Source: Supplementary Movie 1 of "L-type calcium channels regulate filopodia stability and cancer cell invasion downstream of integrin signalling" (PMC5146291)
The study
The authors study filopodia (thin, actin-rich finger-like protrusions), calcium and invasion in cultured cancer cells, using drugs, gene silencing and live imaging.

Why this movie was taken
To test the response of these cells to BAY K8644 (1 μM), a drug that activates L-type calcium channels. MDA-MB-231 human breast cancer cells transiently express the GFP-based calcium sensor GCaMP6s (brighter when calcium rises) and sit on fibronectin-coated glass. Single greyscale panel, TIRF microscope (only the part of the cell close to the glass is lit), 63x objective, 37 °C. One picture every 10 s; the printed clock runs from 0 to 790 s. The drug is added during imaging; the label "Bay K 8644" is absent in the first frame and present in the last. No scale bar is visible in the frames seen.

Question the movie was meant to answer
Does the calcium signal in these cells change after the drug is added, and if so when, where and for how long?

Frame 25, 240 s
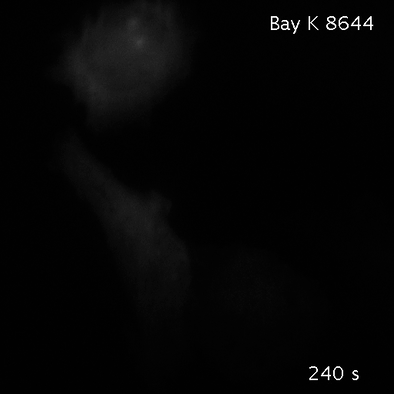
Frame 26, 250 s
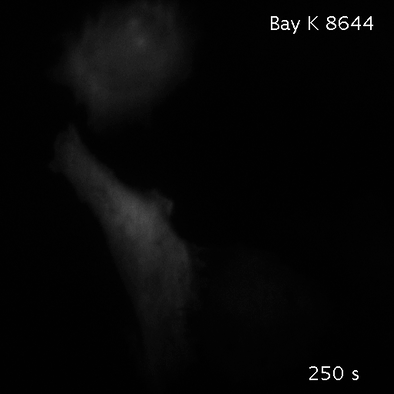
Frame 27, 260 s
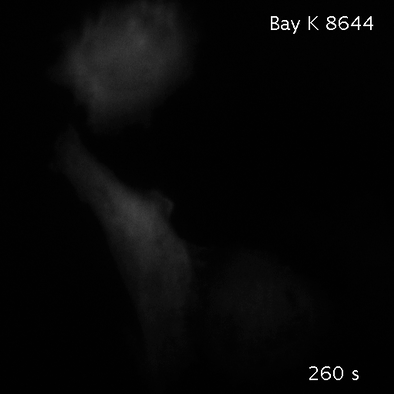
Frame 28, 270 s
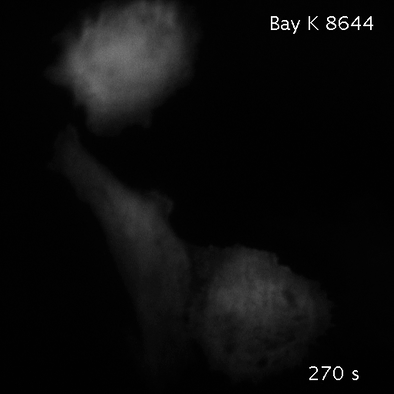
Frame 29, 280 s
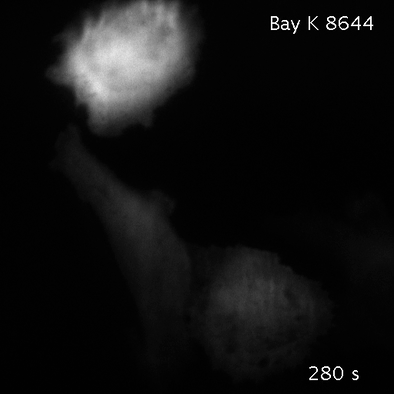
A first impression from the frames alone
The order of calcium onset follows neighbour rank outward from one first-responding cell. Frames and notes: the elongated cell rises at 230-240 s. Its two neighbours, on opposite sides, both begin at 260 s. The fourth cell, beyond the third, jumps between 270 and 280 s. Peaks alone (250, 270, 280, 290 s) hide this, because the broad cell starts with the third cell but climbs for longer. Knowledge: MDA-MB-231 cells release ATP and respond to it with calcium transients (PMC4406012, cited in the notes), and gap-junction coupling is another general route. Inference: the drug may ignite the most sensitive cell, with some later responses relayed. With four cells the order could be chance, and independent delays in each cell explain it equally well.

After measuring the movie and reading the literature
Staggered calcium flashes, but no proven cell-to-cell relay
After a calcium-channel drug was added, all four cancer cells in view lit up one after another within about 32 seconds, in an order that looks like outward spread but that chance gives one time in three, and three well-separated cells in the sister movie were staggered just as much.

Tests that could prove a relay, namely many fields with shuffled onsets, ATP or gap-junction block, vehicle addition and faster imaging, cannot be run on this material. What follows is one field of four cells and one sister movie.

All four MDA-MB-231 cells raise calcium after BAY K8644, at different times. The elongated cell reaches half-rise at 243 s, the touching round cell at 264 s, the broad cell at 273 s and a dim fourth cell at 274 s, rising 7.5 to 12.6 fold. None fired before the drug. Focus softens at drug addition, but a global change cannot light separate cells at separate times. The stagger is real.

The finer claim, that onset follows neighbour rank, is not resolved. It depends on the broad cell preceding the fourth, and that gap is at most about 6 s with 10 s frames, reversing at a high threshold. The two neighbours do not start together: the third is already up at 250 s. With the elongated cell first, chance gives the claimed order one time in three.

A signal through the contact might brighten the contact side of the third cell first. It does not; the centre leads slightly. This weighs on gap junctions more than on ATP, and 10 s sampling could miss it.

In the sister movie three pancreatic cancer cells that do not touch respond at 233, 252 and 276 s. Contact is therefore not needed for such a stagger, in that cell type. A 10-fold event in a fourth cell there at 620-640 s draws no comparable event from the other three.

Some measurements point the other way. Half-rise order follows distance from the first cell in both movies, jointly about 1 in 12 by chance, though chosen after the fact. Centre and bottom cells co-vary late in Movie 2, and two pairs show weak 40 s lags, uncorrected for 12 comparisons.

The source paper shows stills of this field and fold change at 1 and 10 min; a word search found no mention of waves, onset or neighbours. ATP and P2Y2 relay between wounded breast cancer cells is published, as are unequal delays in a uniform epithelial population.

My reading: independent delays about 55%, relay 25%, uneven drug arrival or pipetting 18%, artefact 2%. Times and folds are seen; every mechanism is inferred. The modest lesson is that a fixed 1 min reading catches these four cells at different phases of their transients.

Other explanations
1. First cell relays to others by ATP/P2Y2 or gap junctions: about 25%. For: distance order in both movies, touching cells, items i-v above, published ATP relay. Against: broad-fourth order unresolved; no clear contact-side lead; 0 of 3 cells follow the large late event in Movie 2 with a comparable event. P2Y2 evidence is mixed: ATP response in MDA-MB-231 is stronger than in MCF-7, blunted against MCF10A.
2. Uneven arrival of drug or fluid, or ATP released by pipetting: about 18%. For: no vehicle-addition record found; upper part of the elongated cell leads its base (about 33% against 15% of rise at 240 s); amlodipine lowers but does not abolish the response (Fig. 1e). Against: a straight front fits four cells poorly, leaving residuals up to 8 s with one spare degree of freedom; diffusion should even out a 130 um field in tens of seconds (inference).
3. Focus, glow or file artefact for the main stagger: about 2%. Sharpness changes at frame 21 and 260-310 s, but 7-13x rises inside separate outlines at separate times are not global. Artefact does limit low thresholds in the fourth cell.

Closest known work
Nearest, opened: PMC5982755. Scratching breast cancer cells gives an outward calcium wave up to 500 um, blocked by apyrase and a P2Y2 antagonist; MDA-MB-231 are in a cell-line comparison. Same: calcium onset spreading between breast cancer cells. Differs: mechanical start, confluent sheet, known source, drug tests. Left as new: only the per-cell delays after BAY K8644 in one field of four cells; no mechanism.
PMC4387530 (opened): urothelial cells given ATP show immediate, delayed and absent responses; after wounding, only a weak trend of peak time with distance. Same: unequal delays. Differs: cells and agonist.
PMC4406012 (opened): MDA-MB-231 release ATP and have P2Y2-dependent calcium rises; no propagation in passages read.
PMC12071985 (opened): lower P2Y2 protein and blunted ATP response in MDA-MB-231 against MCF10A.
PMC5640625, PMC5226819 (abstracts only): astrocyte waves; gap-junction model.
Searches found no paper on BAY K8644 onset order in cancer cells.

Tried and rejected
Contact-side-first rise: not found in the third cell, slight lean only in the broad cell. Follow-on after the large late event in Movie 2: 0 of 3 cells with a comparable event. Lagged correlation 400-700 s: mostly null, exceptions reported under best_explanation. Planar front: poor fit with four points. Movies 3 and 4 as no-drug controls: saturated one- or two-cell fields; panel-mean blips up to about 1.27x, order not testable. Light change at frames 21-23 (1.24 to 1.44 grey levels in the upper background): too small to matter.

